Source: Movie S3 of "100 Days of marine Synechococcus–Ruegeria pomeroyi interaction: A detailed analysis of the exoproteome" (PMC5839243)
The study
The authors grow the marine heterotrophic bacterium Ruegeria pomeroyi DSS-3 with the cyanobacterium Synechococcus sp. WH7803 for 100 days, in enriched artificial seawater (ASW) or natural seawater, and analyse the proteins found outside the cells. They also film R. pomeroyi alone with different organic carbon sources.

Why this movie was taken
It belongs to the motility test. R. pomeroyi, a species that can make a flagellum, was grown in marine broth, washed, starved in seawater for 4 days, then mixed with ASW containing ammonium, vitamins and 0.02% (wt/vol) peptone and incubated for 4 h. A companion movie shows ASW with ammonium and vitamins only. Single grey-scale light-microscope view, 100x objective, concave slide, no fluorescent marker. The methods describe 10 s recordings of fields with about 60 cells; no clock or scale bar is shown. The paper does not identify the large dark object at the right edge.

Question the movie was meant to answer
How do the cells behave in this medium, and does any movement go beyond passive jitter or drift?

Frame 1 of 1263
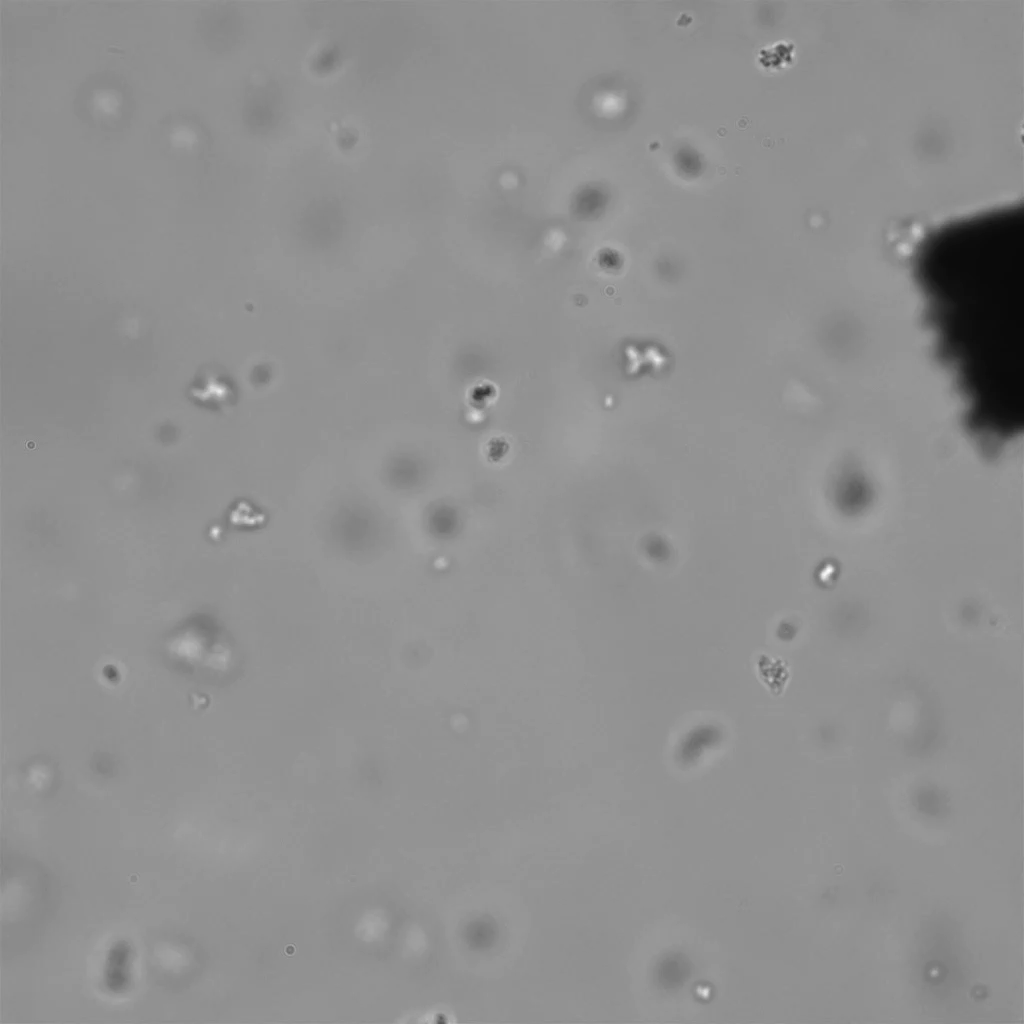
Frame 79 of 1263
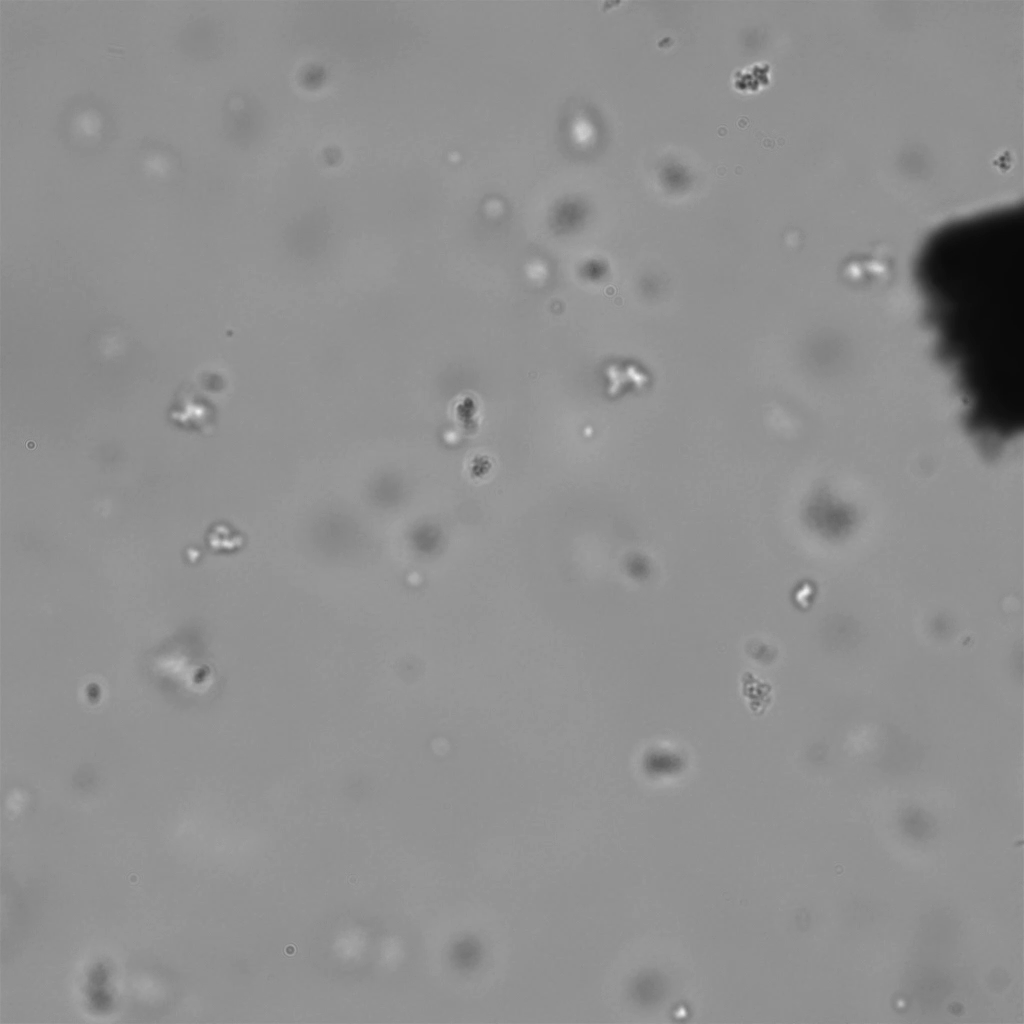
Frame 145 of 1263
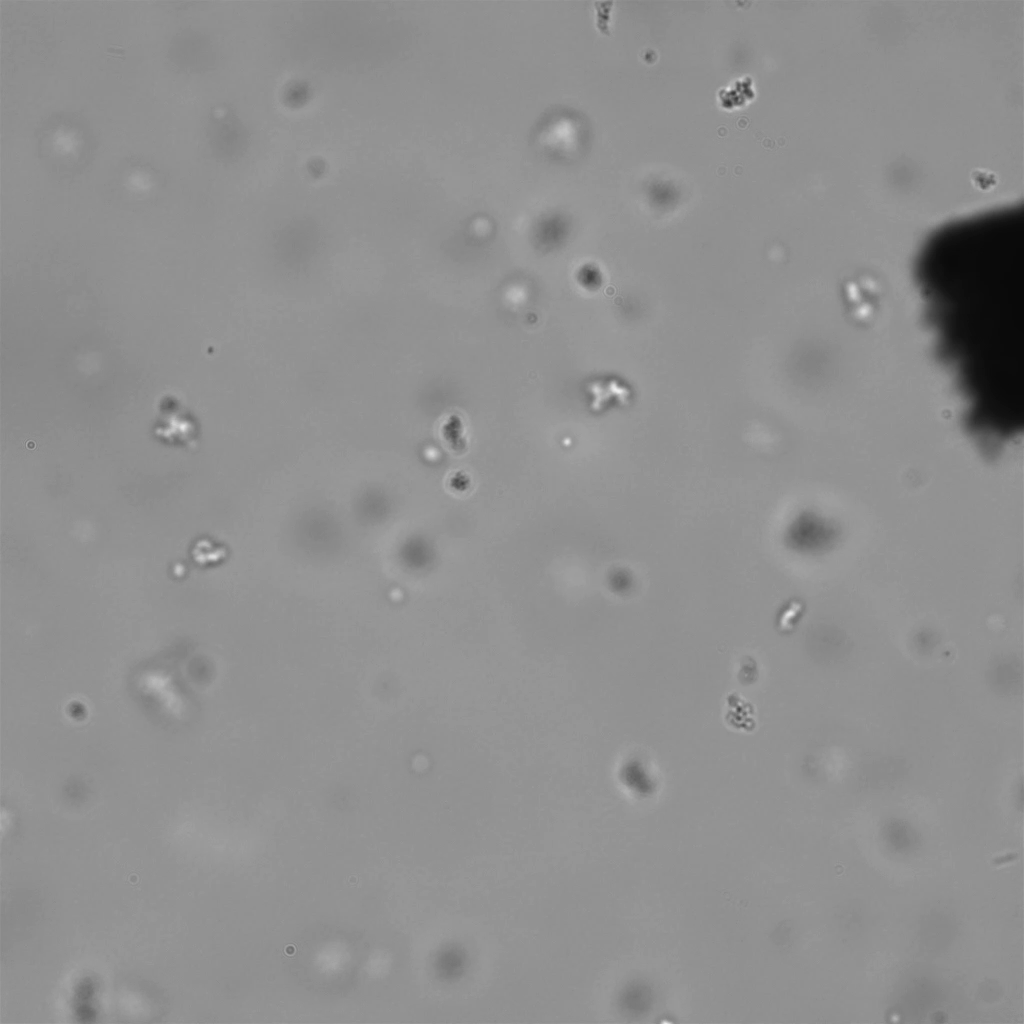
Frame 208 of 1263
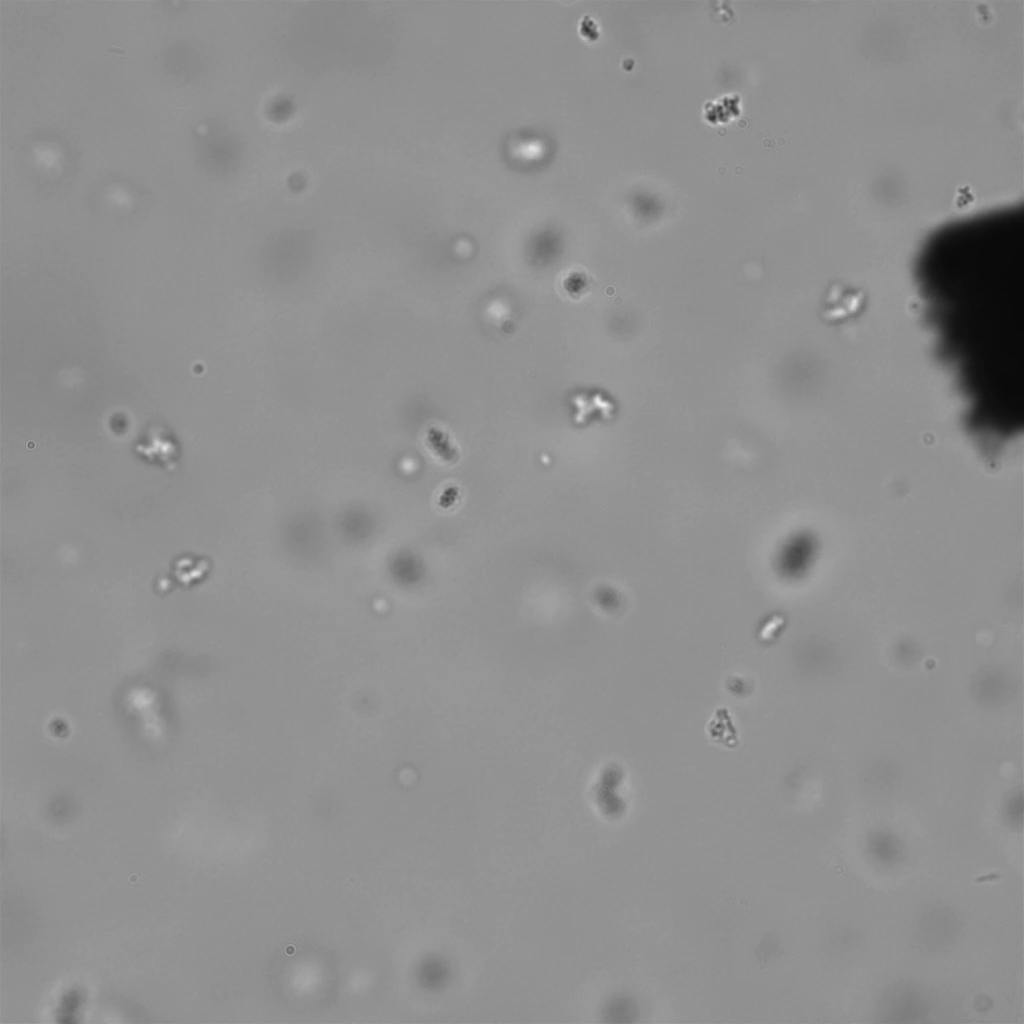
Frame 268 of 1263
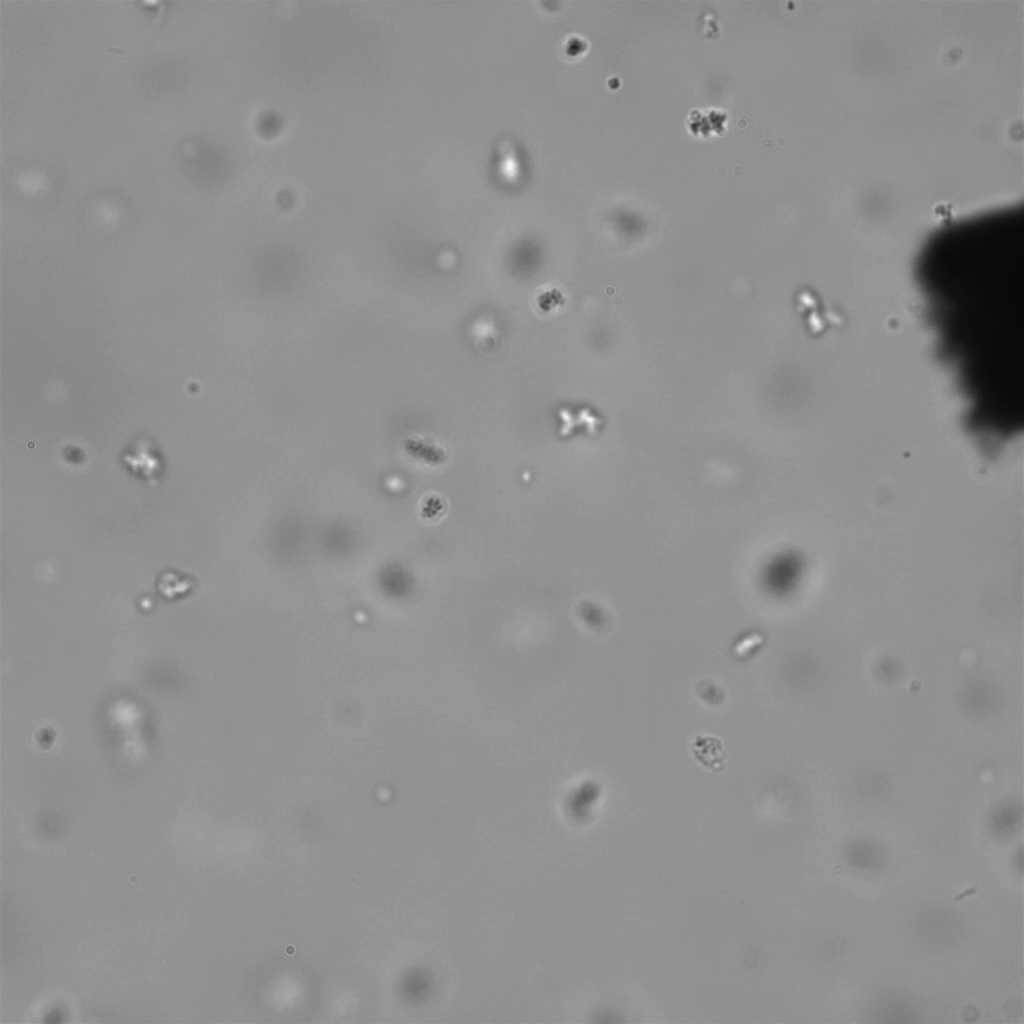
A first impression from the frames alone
One clump seems to spin steadily in one direction, like a rotor, through the whole movie. My notes described separate 'swings' and 'tilts', but in the contact sheets the long axis follows one repeating order. It slants up to the right (frame 1), lies flat (73-79), slants down to the right (109-145), stands upright (181-217), then slants up to the right again (253-289). The upright state recurs near frames 181-217, 433, 685-709, 937 and 1189, so a half turn takes about 250 frames, always clockwise, for roughly two and a half full turns. Brownian rotation should wander and reverse. A local vortex should turn neighbours too, but the bright two-lobed rod nearby only wobbles about one slant. Shear between depths should roll a body about an axis in the image plane and would not easily give monotonic in-plane turning. Inference: one or more cells in the clump may run a flagellum off-centre and turn the whole aggregate, which would be motility hidden in the 'passive' clumps. The main rival is a propeller-shaped clump that spins as it settles along the optical axis.

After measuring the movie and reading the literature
Some bacterial clumps spin steadily one way
In one film of starved marine bacteria given a little peptone, 3 of 23 measured clumps (4 with a weaker one) turned steadily one way, clockwise or counter-clockwise, while none of 31 clumps in the no-food film did; swimming cells inside the clumps are the likely but untested cause.

The cause is untested: nobody here blocked the motors, used a mutant or killed clumps, or saw flagella. What can be tested is whether clumps turn persistently, and 3 of 23 measured clumps do, 4 with a weaker one.

Starved Ruegeria pomeroyi given 0.02% peptone should become motile. The clump picked by the first reader passes through the same slants five times, always clockwise. Self-registration gives a straight line of angle against time (R2 0.997; MSD exponent 1.9), about 64 degrees per 100 frames, and the unrotated image recurs at 252 and 504 frames. By eye it turns about 900 degrees; registration, which can under-read, gives 772.

It is not alone. Two large clumps turn counter-clockwise, with practically every step of one sign, and a fourth turns less regularly. Those two also roll, and their images do not recur at the predicted period, so their sense is secure but their number of turns is not. Nineteen others in the film fail the test, two of them intermediate.

In the no-carbon film 0 of 31 clumps spin, as motor-driven turning predicts. In the conditioned-medium film, where the authors report motility, 0 of 10 spin; that counts against a general rule, although repeated and defocused frames weaken it. The contrast with the no-carbon film is modest (about p = 0.03 with four spinners, 0.07 with three), rests on one field each, and uses a threshold set afterwards.

Brownian rotation is too irregular. Fitted fluid vorticity is about 0.03 degrees per 100 frames, and two well-textured neighbours stay still. A lopsided clump spinning as it sinks predicts one direction of travel. Instead the first clump goes from dark to bright-cored, not quite monotonically, the other two from bright to dark, and of 28 non-spinners only two, both entering at the edge, change as much. I infer opposite travel along the optical axis and so propulsion; flagellated cells in the clumps are the simplest source (about 80%).

If the film lasts 10 s, as the Methods state, the rates are about 1.4 and 2.8 rad/s. Caulobacter rosettes rotate at about 1 rad/s and can be driven by one motor, so the kind is known. What seems new is its occurrence in this roseobacter. The source paper's Figure 5 counts motile cells, and its text does not mention rotating clumps. Stepped focus, a motor uncoupler or flagellin mutant, and killed clumps would decide it.

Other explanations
Settling as a passive screw, ~8%. For: irregular clumps can couple turning to sinking, and the focus axis is uncalibrated. Against: A crosses focus in the opposite order to B and C, equally large non-spinners hold focus, and 0 of 31 clumps in S2 turn. Rough estimate with assumed size and density (inference): sinking at about 1 um/s is too slow for these rates.
Vortex or shear, ~4%. For: the field drifts and speed differs between depths. Against: curl 0.03 deg/100 frames, still neighbours, both senses. Shear local to one unsampled depth is not excluded for a single clump.
Outside swimmers pushing the clumps, ~6%. For: three fast small tracks in S3 (not checked by eye). Against: rate steady through the film.
Brownian rotation, <1%. Against: MSD exponent 1.9, R2 0.997-0.999.
Image artefact, ~1%. For: repeated or near-repeated frames (39 of 149 differences near zero in S3, 44 in S2). Against: these cannot turn one object only; non-spinners give about zero and synthetic rotations are recovered.

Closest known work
Nearest: PMC7568532 (opened, passages). Caulobacter crescentus rosettes, mostly sessile, swim and rotate in 3D at ~1 rad/s, powered by as few as one flagellar motor. Same: multicellular clump, slow persistent rotation, similar order of rate. Left as new here: the organism (a marine roseobacter), irregular clumps after starvation and peptone, and both spin senses in one field; the motor itself is not shown here as it is argued there.
PMC4641667 (opened, passages): Phaeobacter inhibens rosettes; nothing on rotation in the passages returned.
PMC12363192 (opened by word search): Rhodobacterales flagella; no match for rosette, aggregat or clump.
PMC13086583 (abstract opening only): flagellar torque dipoles power discs.
PMC3692519 (abstract opening only): Ruegeria sp. KLH11 motility regulation.
Eight searches showed no paper on spinning R. pomeroyi clumps; they match open titles and abstracts only.

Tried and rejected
Second-moment angle alone: unreliable in blurred frames. First parallel segmentation gave no output, rerun. One registration was wrong for clumps larger than the patch, pinning their rate to zero; rerun with a larger patch. Small or round objects give false totals from 180-degree jumps and were excluded. A 100-frame block-sign test was not specific: 2 of 33 clumps in S2 and 7 of 29 in S1 also had blocks all of one sign, at low rates (at most ~15 deg/100 frames) and over few blocks; none exceeded 20 deg/100 frames, against 4 of 21 in S3. Excess sideways speed of spinners (0.06-0.14 px/frame, 83rd-98th percentile of non-spinners) is not used, since speed varies with depth. Dropped or narrowed: that A is a lone rotor, exact number of turns for B and C, any general rule for motile conditions.

